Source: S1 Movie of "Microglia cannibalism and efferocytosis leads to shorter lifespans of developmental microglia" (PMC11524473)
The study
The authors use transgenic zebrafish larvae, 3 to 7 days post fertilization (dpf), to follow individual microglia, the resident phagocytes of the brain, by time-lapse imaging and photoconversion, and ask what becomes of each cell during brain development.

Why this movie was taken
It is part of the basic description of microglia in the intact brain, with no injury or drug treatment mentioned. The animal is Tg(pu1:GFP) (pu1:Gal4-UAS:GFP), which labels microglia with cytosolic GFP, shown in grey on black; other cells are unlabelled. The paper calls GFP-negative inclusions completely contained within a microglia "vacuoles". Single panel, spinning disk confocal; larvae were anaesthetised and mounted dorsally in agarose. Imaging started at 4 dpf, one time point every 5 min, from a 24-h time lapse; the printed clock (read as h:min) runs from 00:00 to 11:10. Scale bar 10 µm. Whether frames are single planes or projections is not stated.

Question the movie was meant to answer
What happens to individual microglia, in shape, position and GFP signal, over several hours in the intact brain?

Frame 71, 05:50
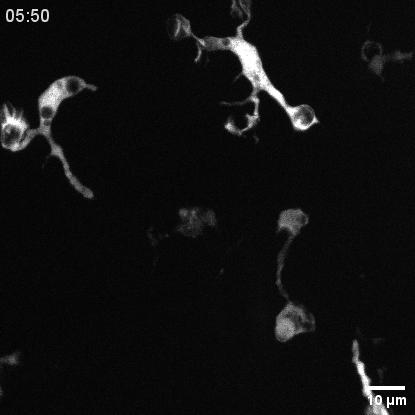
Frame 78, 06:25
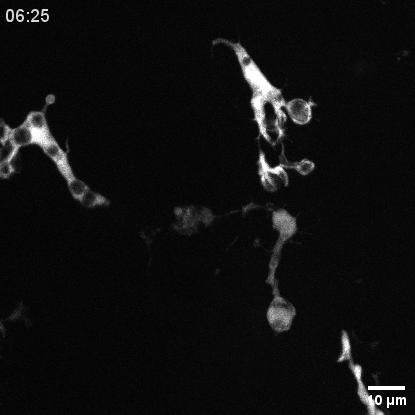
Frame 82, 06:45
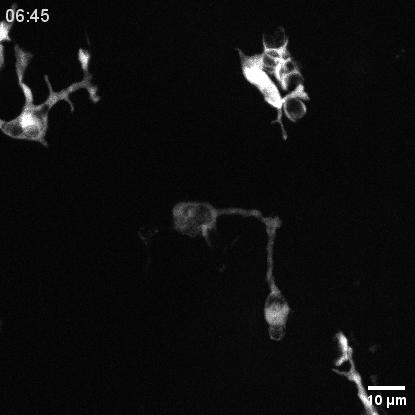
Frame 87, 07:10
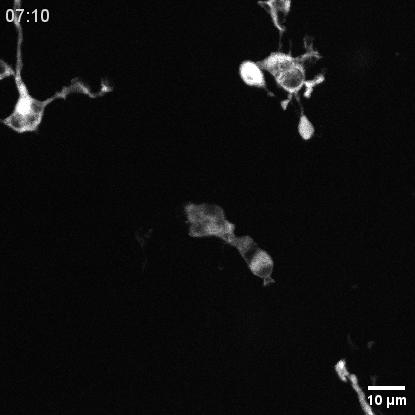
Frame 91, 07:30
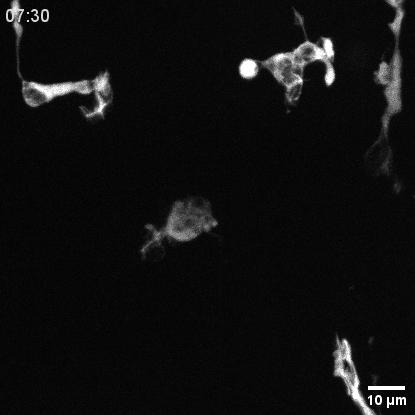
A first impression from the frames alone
A living microglia apparently eats a dead microglia piece by piece: ovoid, main body, then branch scraps. The newcomer covers the ovoid at 05:50, and that site is empty by about 06:55. It then wraps the main mass from 07:10 and reaches the outlying branch trace at 07:15-07:20, which is gone by 07:30. The site holds no separate granular debris later. Removal of all three separated parts makes chance overlap unlikely and suggests microglia are cleared by their own kind, not only neurons. Complete internalisation is inferred.

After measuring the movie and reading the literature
Brain immune cell clears a dead neighbour's remains
In one event in a living fish brain, a microglia reaches three separated remains of a dead microglia one after another and each loses its separate identity only after contact, an example of the "microglia cannibalism" that the source paper itself reports.

Two limits come first. Ingestion cannot be tested in this one-colour movie, and the persistence control came out mixed.

The observation itself holds, for one corpse. After the central microglia dies it leaves an ovoid, a granular main mass and a faint branch trace, all fixed in the drifting tissue. With drift corrected, 3 of 3 parts lose their separate identity only after a dim newcomer touches them. The ovoid is cupped at frame 70, first empty at 84 and empty for good from 87. The branch trace is covered at 89 and at background in process-free frames from 96. When the newcomer leaves at 127-132, no granular debris remains.

The main mass differs from the first reading. It was gripped at frames 79-82 and released unchanged at 85 (25.4 against 25.3), before the whole cell moved on to it from 86. It faded about 40% before contact and stayed a visible lobe beside the newcomer to about frame 100, so draping is not excluded.

S6 Movie is the parent field of this crop and shows cells S1 does not, so it probably covers more depth. The ovoid and branch disappear there too. It also marks nine deaths by frame 130, whose fates I judged by eye. One, this cell, is cleared part by part. Two leave granular remains for about nine hours; microglia came beside and across one of them in projection without removing it at once. Three lose signal without a microglia plainly covering them. Three cannot be judged. Granular remains can therefore last, but not every corpse disappears by being eaten. The three that faded were still cell-shaped or swollen, unlike the granular remains here.

Of three independent movies, S3 shows debris lost as a process reaches it, S2 and S5 are ambiguous, and none shows the three-part sequence.

The interpretation, that microglia clear their own dead, is the source paper's title result. S1 Movie is labelled as showing quick removal of debris, and Fig 3 gives the photoconversion and 3D evidence the reader asked for. Fig 4 adds that blocking phagocytosis lowers the count of cannibal cells. Sequential engulfment is known for neuronal corpses in zebrafish; in adult mice astrocytes do this job. What is left is single-animal detail: the order, one failed grasp, and two long-lasting remnants.

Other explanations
1. The remains fade or leave focus by themselves (about 8% for all three parts). For: the main mass fades about 40% before contact; of 9 marked corpses in S6, D loses its signal between frames 34 and 35 before any visible contact, B fades as a swollen ball over about 3 h, and A is lost at about frames 50-52 with only a process nearby. Against: those three were cell-shaped or swollen bodies losing diffuse GFP, whereas the S1 remains were already granular; two granular remnants nearby lasted about 9 h; three losses here follow contact in order.

2. The eater drapes over or displaces the remains rather than ingesting them (about 25% for the main mass, under 10% for ovoid and branch). For: lobe visible to about frame 100; first grasp released. Against: nothing remains when the eater leaves.

3. Another phagocyte contributes (10%). S6 shows a bright microglia overlapping the eater in projection with its tip near the ovoid from frame 60, dying at 87-88. Unlabelled astrocytes cannot be seen.

4. Fusion with a still-living cell (under 3%). Against: GFP drop and granular collapse at frames 46-56, and the authors' own marker on this cell.

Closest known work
PMC11524473 (source; opened): nearest. Same phenomenon and same movie, with two-colour proof in other animals. Left as new: only the order of three parts, one failed grasp, and two long-lasting remnants, in one animal.

PMC11527359 (primer; opened): restates that microglia eat microglial debris.

PMC9674339 (opened in passages): zebrafish microglia engulf apoptotic neurons one at a time through one branch, and phagosome formation can be aborted. Same sequential logic, neuronal cargo.

PMC9592609 (opened in passages): in adult mouse, astrocytes clear microglial debris and microglia-to-microglia uptake is almost zero in vivo. Opposite result, other stage and species.

PMC6571464 (abstract only): macrophages consume their own dead.

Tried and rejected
Fixed-position traces: rejected, tissue drifts through the masks. Template tracking of the mass after frame 80: rejected, correlation 0.25-0.72 once covered; the left branch was used instead (0.86-0.92 for frames 80-88). Counting the bead and thread as eaten parts: too dim. Box traces for the other S6 corpses: rejected as contaminated by passing cells, markers and drift, so those fates are by-eye calls. Ghost values at S6 frames 88-94 contain the authors' marker, and 130-142, 220 and 250 are unreliable. My earlier wording that microglial debris "does not simply vanish" was too broad and is withdrawn: 3 of 9 corpses do lose signal without clear contact.

